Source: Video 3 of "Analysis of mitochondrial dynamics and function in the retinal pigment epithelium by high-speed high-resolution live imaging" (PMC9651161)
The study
The authors use fast, high-resolution spinning disk confocal imaging to follow the shape, movement and function of mitochondria in living retinal pigment epithelium (RPE), in primary pig cell cultures and in mouse tissue.

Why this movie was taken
It is part of the description of mitochondrial function in untreated primary pig RPE monolayers. The same field is shown in two panels. Left: TMRE, a dye whose fluorescence rises with mitochondrial membrane potential, in false colour (warmer colours mean higher intensity; the frames run from dark blue to purple and pink). Right: MitoTracker Deep Red (red), which labels mitochondria; its localization also depends on membrane potential. The stated interval is 5 s for 1 min; the printed clock runs from 0 to 58 s. Scale bar 1 µm. Whether these cells were on filters or glass is not stated.

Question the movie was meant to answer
Does membrane potential vary within single mitochondria and over time, and does it bear any relation to changes in mitochondrial shape?

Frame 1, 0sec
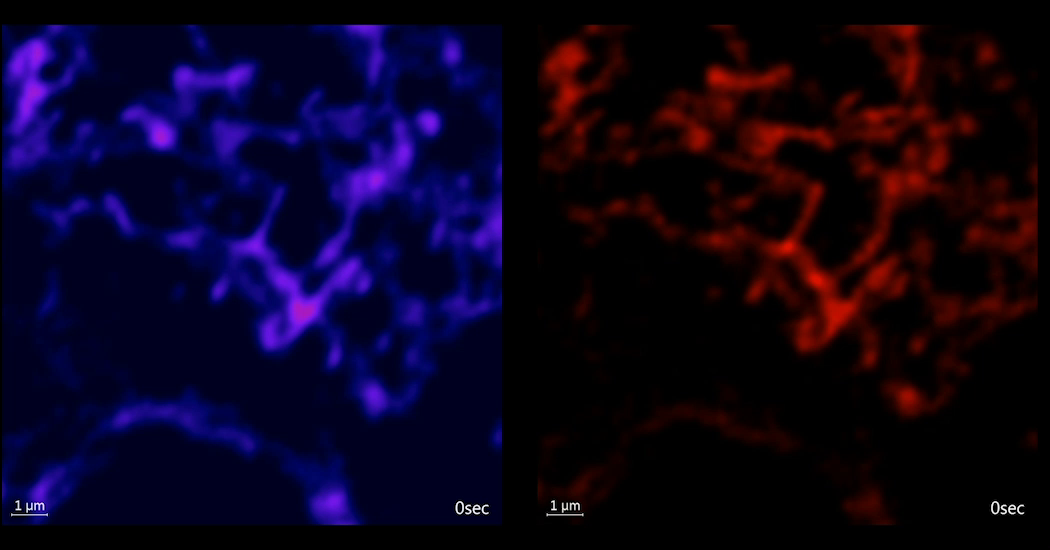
These mitochondria belong to retinal pigment epithelium, the pigmented monolayer that supports the photoreceptors and depends heavily on oxidative phosphorylation. In each mitochondrion the respiratory chain pumps protons out across the inner membrane, and the resulting voltage, negative inside, drives ATP synthesis and calcium and protein import. TMRE, a cation, accumulates reversibly according to that voltage, whereas MitoTracker Deep Red mainly marks where the organelles are, though its loading also depends on potential. Over one minute, the pairing tests whether potential differs along a single mitochondrion, fluctuates, or tracks changes in shape.

At the start the mitochondria are polarized and mostly connected, forming branched tubules with a few short or rounded elements. A tubule from a bright cluster runs unbroken in MitoTracker to the left arm of a V-shaped branched structure, but its TMRE fades along the last stretch. TMRE peaks at the V's junction, where MitoTracker is also near its highest, so thick or overlapping tubules could account for that peak. Uneven potential is better suggested where the dyes part. A thin side arm of the V, clear in MitoTracker, holds less TMRE. Conversely, an arc of mitochondria bordering a large organelle-free region, possibly the nucleus, is faint in MitoTracker yet retains clear TMRE, as, less strongly, does a small round mitochondrion near the network. The two dyes therefore do not simply report the same thing, and changes over time will be more telling.

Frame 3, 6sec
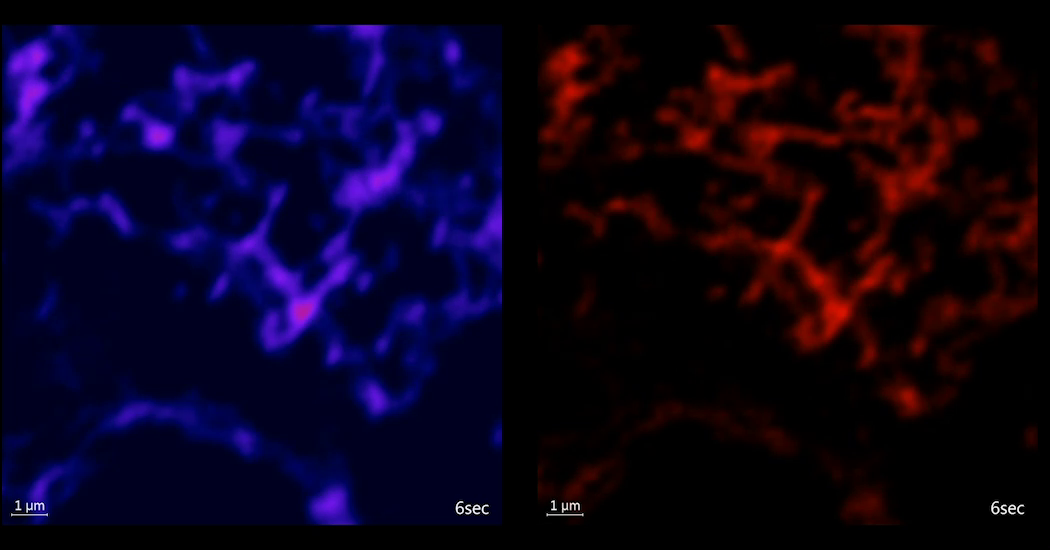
The clearest change in these six seconds is a separation. The tubule from the cluster loses its link to the V's left arm: MitoTracker ran unbroken there at 0 s, but now drops to about a fifth of its former level across a gap of roughly 0.4 µm, and the tubule's blunt end lies nearer the V's right arm. Scission fits, but loosening of a contact or tilt out of focus would look similar. The lost stretch already held little TMRE for its MitoTracker, so low potential may have come before parting, although so thin a tip is hard to judge.

The remaining mitochondria stay polarized. TMRE still peaks at the V junction, though extra thickness there could explain it. In the cluster, TMRE spreads from one focus into a broader patch, while the tubule's neck leaving it thins in both dyes without breaking. A short mitochondrion beside the V's right arm now stands apart, through movement or fission. The horizontal tubule above the V remains continuous in MitoTracker yet holds little TMRE between its brighter ends, which suggests uneven voltage or a narrow matrix along one organelle. On the perinuclear arc, TMRE gathers into a distinct spot, but MitoTracker rises there at least as much, so gathered matrix or a shift in focus explains it better than a local rise in potential.

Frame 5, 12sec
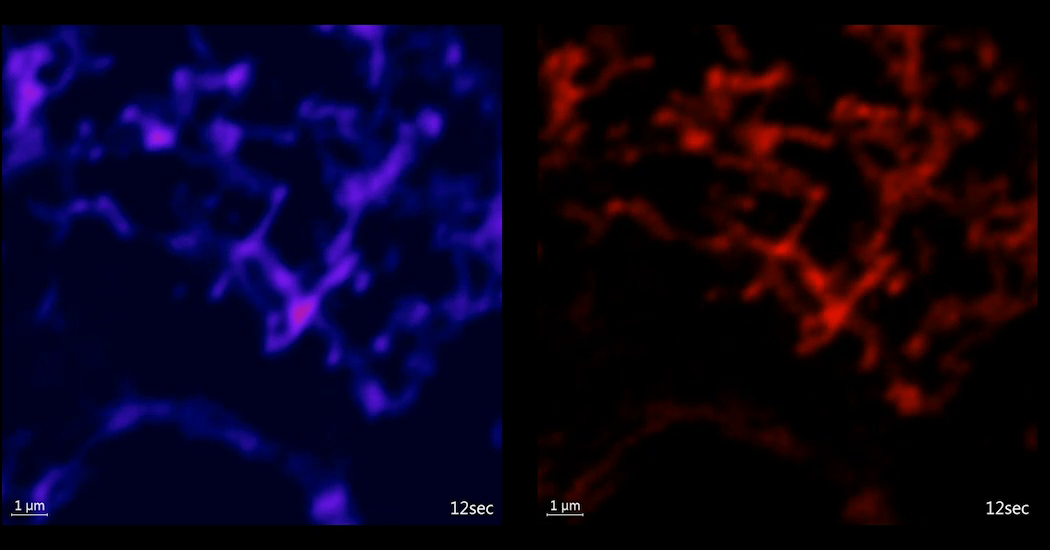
The network remains polarized, and most of its changes over these six seconds look like small movements or reshaping. The gap between the cluster's tubule and the V's left arm stays open in both dyes, so that separation outlasts one image, while the tubule's end now lies against the right arm. Its neck near the cluster looks thicker and more continuous, which argues that its earlier thinning was not the start of a second break.

In the cluster, the broad TMRE patch narrows and dims by about a fifth. MitoTracker weakens only half as much and its peak there is unchanged, so matrix moving or spreading can explain part of the dimming but a small local fall in voltage is also possible. A bent tubule above the cluster becomes clearer with both dyes, consistent with movement into focus.

TMRE still peaks at the V junction while the hooked extension below it changes shape, so the peak does not depend on that hook's exact form. The horizontal tubule again holds little TMRE despite clear MitoTracker, making its unevenness persistent. On the perinuclear arc, the TMRE spot fades although MitoTracker there does not; the change was brief, possibly a small voltage fluctuation or a focus shift.

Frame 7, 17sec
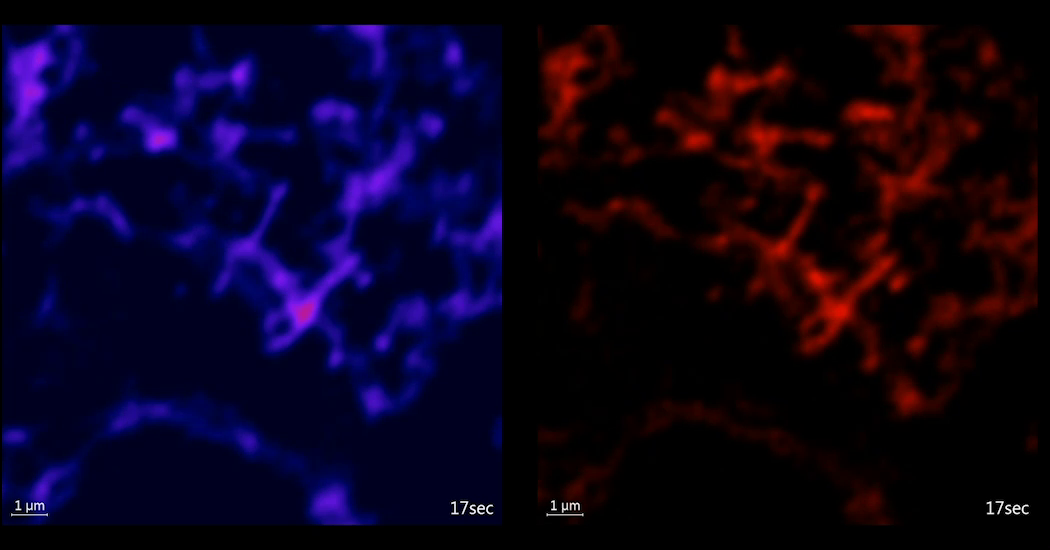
The mitochondria keep their voltage while the tubules keep reshaping. The bent tubule above the cluster shortens into a compact arch that brightens with both dyes. Because MitoTracker rises too, gathered matrix or a shift into focus explains this better than a local gain in potential. In the cluster, TMRE resolves into two foci with a notch between them. The tubule toward the V weakens mainly in MitoTracker, which roughly halves at its faintest point, while TMRE there holds steady and keeps the tubule joined. This argues against committed fission, and against reading either dye alone as a measure of width.

The hook below the V now curls into what looks like a small ring, though a fused loop cannot be told from ends that merely touch. The junction still holds the highest TMRE, about a tenth brighter than before with no MitoTracker gain, a change too small to separate voltage from focus. On the perinuclear arc, the TMRE spot sharpens again, this time without a matching MitoTracker gain; this makes a recurrent focus or voltage fluctuation more likely than a single brief event.

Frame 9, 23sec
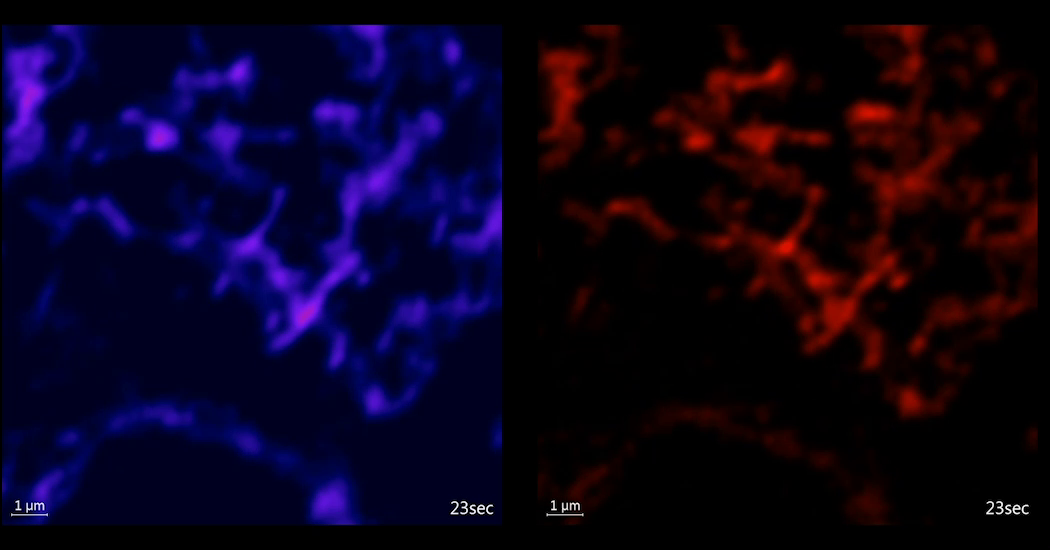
The network stays polarized while contacts between mitochondria form and loosen within seconds. The small ring below the V opens: its outer side shrinks to a separate spot beside a straighter tail in both dyes. Ends that merely touched, or part of the loop leaving focus, explain this more simply than a fused loop being cut.

As the ring opens, TMRE at the V junction dims by about a sixth but remains the brightest in the field. MitoTracker there falls by about a quarter, so loss of overlapping matrix explains the dip without any fall in voltage, and it is no evidence that potential follows shape.

The tubule from the cluster to the V strengthens again, by roughly a fifth to a quarter in both dyes, as expected if matrix flows back, further weakening the case for fission there. At the cluster's far end, a round mitochondrion that stood apart now meets the tubule tip. This could be docking before fusion, but contact alone does not show that the membranes or matrices have joined.

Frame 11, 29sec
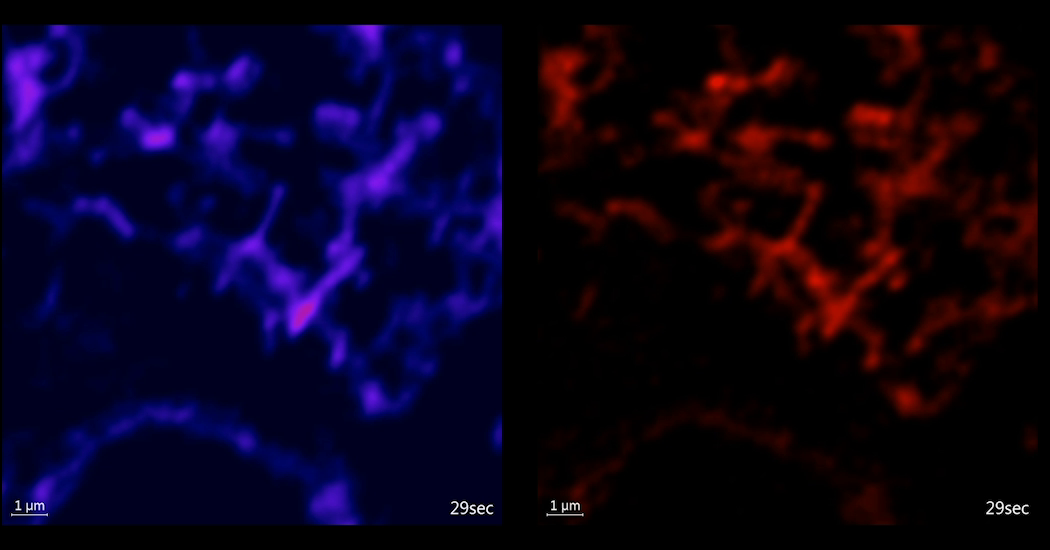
The clearest sign yet that potential can change independently of shape comes from the branch to the right of the V. Its TMRE fades by about a third over six seconds while MitoTracker still traces the tubule with little loss, which is not what simple loss from the focal plane predicts. A small local depolarization is plausible, though it needs to persist or recur to be convincing.

In the dumbbell-shaped mitochondrion beyond the horizontal tubule, the bar thins in both dyes without breaking as one end brightens strongly in both. Matrix gathering into that end fits better than a voltage change.

At the V junction the tail left by the opened ring shortens into a blunt end and the TMRE peak enlarges, with only a slight MitoTracker gain. Matrix gathering as the tail retracts could raise TMRE, but so could higher voltage. On the V's left arm, a short mitochondrion that looked separate now runs continuously into the branch point in TMRE, through fusion or simply contact. The tubule from the cluster ends in a knob beside the right arm, with a notch between them, so that connection may only be apposition.

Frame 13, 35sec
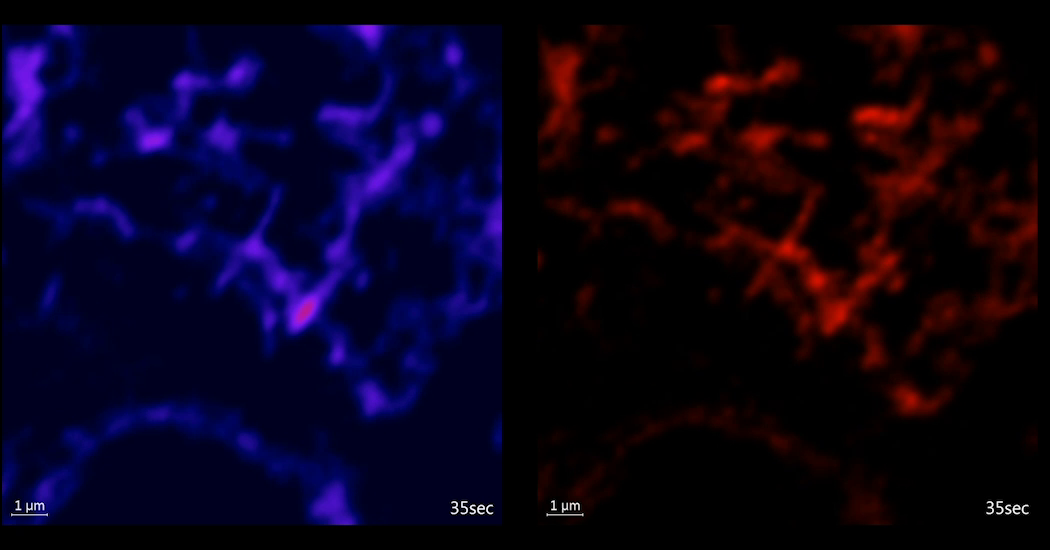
The branch to the right of the V loses still more TMRE, to less than half its level twelve seconds ago, while MitoTracker has dropped by only about a sixth and still outlines the same tubule. Neighbouring dim mitochondria keep their TMRE relative to MitoTracker. A partial, local depolarization that has now deepened over two intervals is therefore the better explanation, although a focus difference between the two dyes is not excluded. Across the whole network TMRE also dips by about a tenth, twice the MitoTracker loss, so slight general depolarization, bleaching or dye loss runs alongside.

Elsewhere the mitochondria stay polarized while their contacts rearrange. The round mitochondrion that had met the cluster's far tip now stands apart in TMRE, so that contact was probably brief docking or apposition rather than lasting fusion. Above the cluster, the compact arch has flattened and now runs into a thin curved tubule, with a matching extension in MitoTracker. Fusion could produce this, but so could a linking segment moving into focus.

The right arm of the V loses its overshooting end and now meets the cluster tubule's knob through a narrow TMRE bridge, again without proof of matrix continuity. TMRE at the V junction stays at its peak as this arm thins and shortens, so high signal there does not depend on the arm's shape.

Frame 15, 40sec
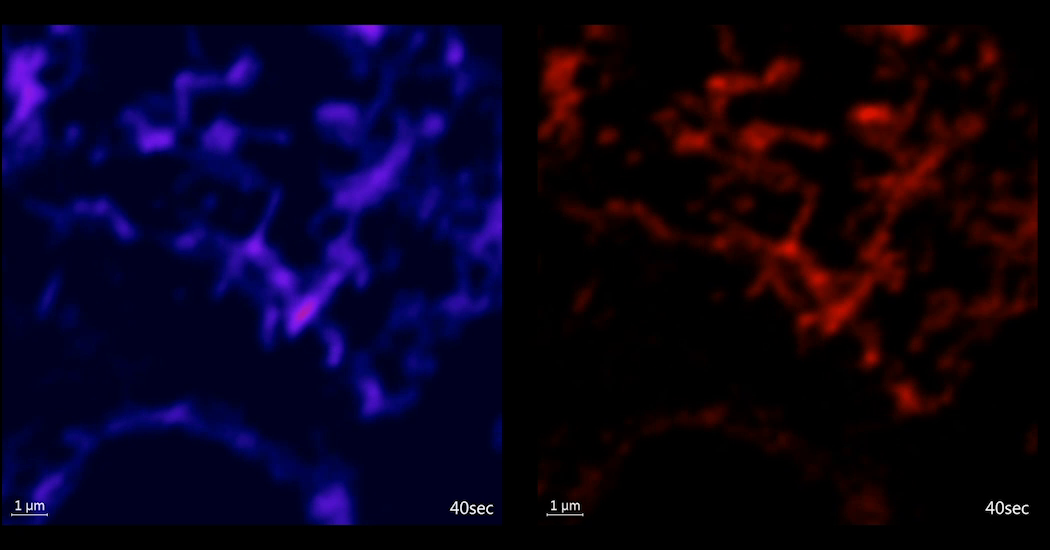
The tubule between the cluster and the V is drawn out into a thin thread, while the mitochondrial mass at both ends becomes broader and blunter. Matrix shifting to the ends, or motor pulling, could produce this. TMRE at the thread's weakest point falls by over a quarter, back to its level at 6 s, but still bridges it, and earlier narrowings here recovered, so fission remains only a possibility. MitoTracker does not fall along the thread and even rises slightly, so loss of matrix alone does not explain the dimmer TMRE; a small local drop in potential, or movement between the two exposures, would also fit.

At the lower end, the knob now merges broadly with the V's right arm, and a small mitochondrion that stood apart joins as a short spur. Fusion is possible, but close packing would look the same. The V junction keeps its TMRE peak despite this change in contacts. The branch to the right stays dim in TMRE, so its loss is not a single-image flicker.

Above the cluster, the former arch is again a compact body, and the thin curved tubule has dimmed and separated from it in TMRE. Their link was therefore probably a passing contact or focus effect rather than stable fusion.

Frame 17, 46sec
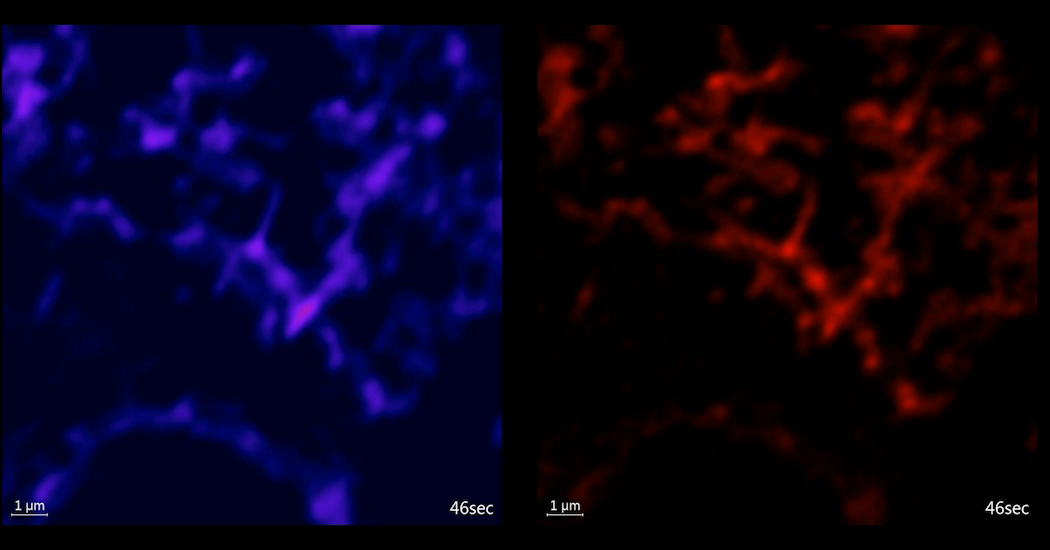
The thin thread between the cluster and the V strengthens again by about a fifth and stays joined in both dyes, so this stretching too fails to become fission. Matrix flowing back as tension eases would fit the parallel rise, which needs no change in voltage. At its lower end, the small spur is drawn in against the V's right arm, while the junction keeps its TMRE peak. The branch to the right remains dim in TMRE relative to MitoTracker.

The compact body above the cluster loosens into two TMRE foci. MitoTracker's peak weakens by about a quarter and breaks up there, but the body's TMRE does not fall overall, so it is spreading, dividing or shifting focus while staying polarized.

The round mitochondrion beyond the cluster's tip, still separate, brightens by nearly a third in TMRE while MitoTracker slightly weakens. This could be a rise in its own potential, which would fit an electrically independent organelle, but movement into focus is not excluded.

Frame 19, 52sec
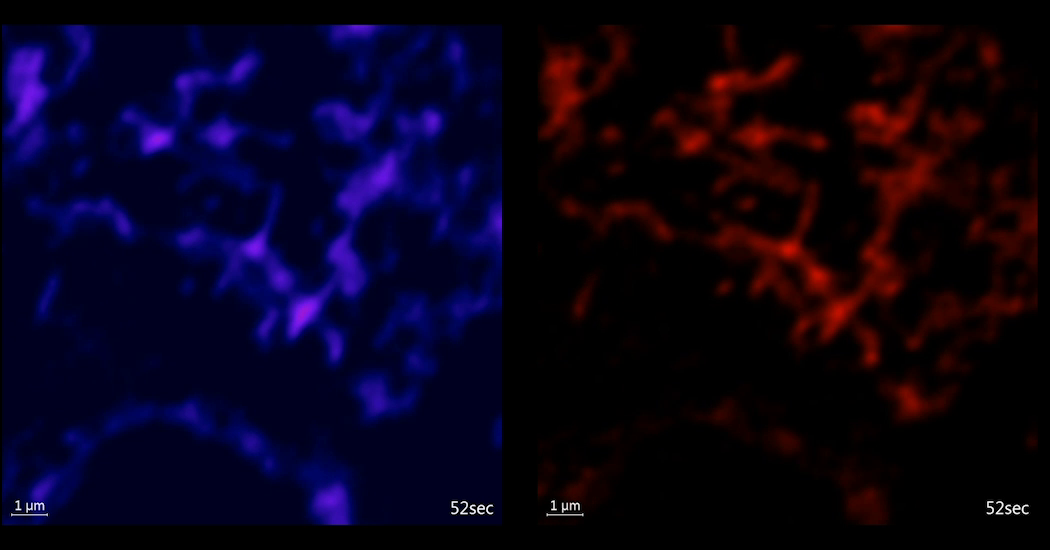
A separate round mitochondrion, about 2 µm farther out than the one beyond the cluster's tip, loses more than a third of its TMRE in six seconds. It had held steady until now, and its MitoTracker, size and position barely change, so this looks like depolarization of a single organelle rather than movement or defocus. TMRE across the whole network falls too, by about an eighth with little MitoTracker loss, through mild general depolarization, bleaching or dye loss, but this organelle falls much further.

The V's right arm redistributes its mass while staying polarized. Between the junction and the knob the arm narrows to a thin TMRE bridge as the knob lengthens into a hanging lobe. MitoTracker still traces a link, so there is no clear separation. The broad merger seen earlier here was therefore probably close packing, at least in part, though a pulled, fused tubule would look similar. The tubule from the cluster to the knob dims again in TMRE, little more than the network as a whole, while the cluster shortens and broadens.

The V junction remains the TMRE maximum, reduced no more than the rest. The round mitochondrion beyond the cluster loses part of the TMRE it had gained, again no more than the network-wide dip requires. Above the cluster, the two TMRE foci rejoin as a curved body, so their earlier loosening was not lasting division.

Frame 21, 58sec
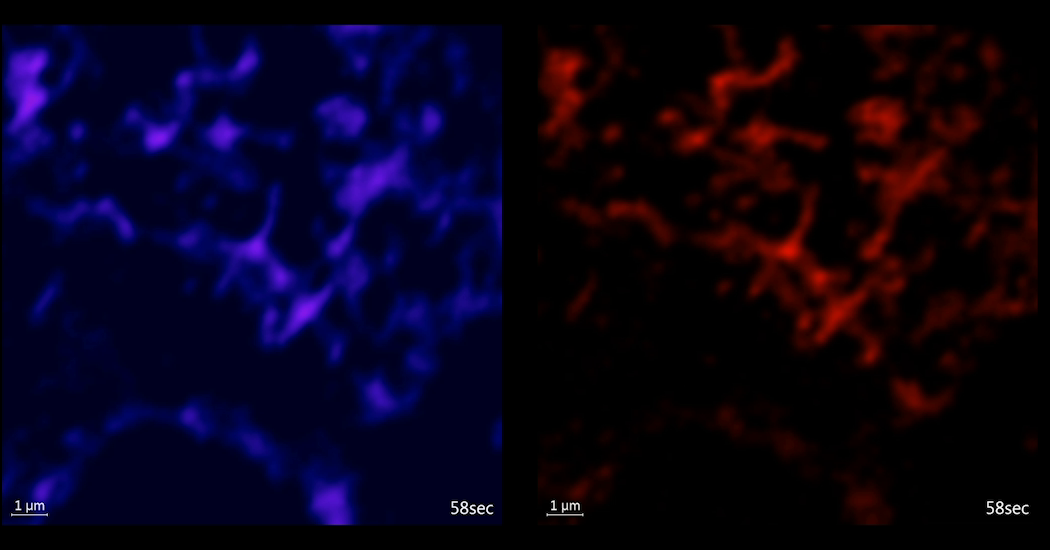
The outer round mitochondrion that began to lose TMRE at 52 s keeps falling, to well under half of its 46 s level. MitoTracker now drops as well, by about a quarter, but still shows it whole and in place. This is the movie's best candidate for one mitochondrion depolarizing without changing shape; whether it recovers lies beyond the last frame. The branch to the right of the V does the opposite: TMRE has regained most of its share relative to MitoTracker, so its loss was temporary.

The chain between the cluster and the V shows a second candidate for separation. The knob splits into a short tapered segment, still joined to the cluster by a thin neck, and a dimmer lobe below. The V's right arm draws to a point just short of both. MitoTracker also weakens across these gaps, so fission, loosened contacts or defocus would fit better than depolarization. Earlier thinning here reversed, so fission remains unproven. Both sides stay polarized.

The V junction's TMRE peak softens as its mass extends along the arm and its tail meets the short mitochondrion beside it in a hook, so redistributed matrix could explain part of the dip. Over the minute TMRE across the network fell by more than a quarter and MitoTracker by about a sixth, so bleaching, dye loss or mild depolarization underlies every local comparison. TMRE stayed uneven within single tubules and changed locally, but showed no consistent relation to shape.

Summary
RPE mitochondria use respiration to maintain an inner-membrane voltage that drives ATP synthesis. TMRE follows that voltage, while MitoTracker mainly shows the organelles. Most mitochondria stayed polarized, and the network kept its layout while its details remodelled within seconds. The tubule from the cluster parted from the V's left arm between 0 and 6 s, then lay against the right arm. The hook below the V curled into an apparent ring at 17 s and opened at 23 s. A round mitochondrion met the cluster tip at 23 s and stood apart by 35 s. The cluster tubule weakened at 6, 17 and 40 s and recovered each time; at 58 s gaps opened near the V's right arm. Two places lost TMRE with MitoTracker largely kept: the branch right of the V (29–46 s, largely recovered by 58 s) and an outer round mitochondrion (52–58 s). Across the network TMRE fell by about 28% and MitoTracker by about 17%, so bleaching, dye loss or mild depolarization underlies the minute.

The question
The movie answers partly. TMRE varies within single mitochondria: the arm of the horizontal tubule holds about half the TMRE per MitoTracker of its body throughout. Variation along one inner membrane is known at the finer scale of cristae (PMC6856616). TMRE also changes over time: relative to MitoTracker it roughly halved in the right branch and again in the outer round mitochondrion, neither of which needed a clear change of shape. The authors present the movie as a scission event but do not mark it. At the 0–6 s separation the lost stretch was already low in TMRE for its MitoTracker, which hints at low potential before parting; at 58 s both dyes weaken together. The V junction's changes partly follow MitoTracker, and the thread's TMRE dip at 40 s came without MitoTracker loss. So no consistent relation to shape appears. Thickness, focus, MitoTracker's own voltage dependence and possible timing differences between channels keep true voltage differences suggestive.

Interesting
First, the outer round mitochondrion lost about 60% of its TMRE in 12 s while staying in place. Local depolarization is likely, but light damage by red dyes is a known risk (PMC11853634). Longer recording at several light doses, with a voltage-independent matrix protein, would separate spontaneous from light-induced loss.

Second, the perinuclear arc has about twice the network's TMRE for its MitoTracker throughout, and becomes more beaded by 46–58 s. It could be a more polarized subpopulation, or differ in dye loading or depth. The mismatch is clear; its cause is uncertain. Z-stacks with a matrix protein, then FCCP, would test it.

Third, mitochondria touch, thin and part within seconds. This could be apposition, transient fusion, motor pulling or aborted fission; in other cells, touching mitochondria can share voltage without mixing matrix proteins (PMC3981180). Contact is likely; fusion and scission are unproven. Photoactivated matrix GFP would test mixing, local laser depolarization would test electrical coupling, and Drp1 imaging would show whether gaps are fission sites.

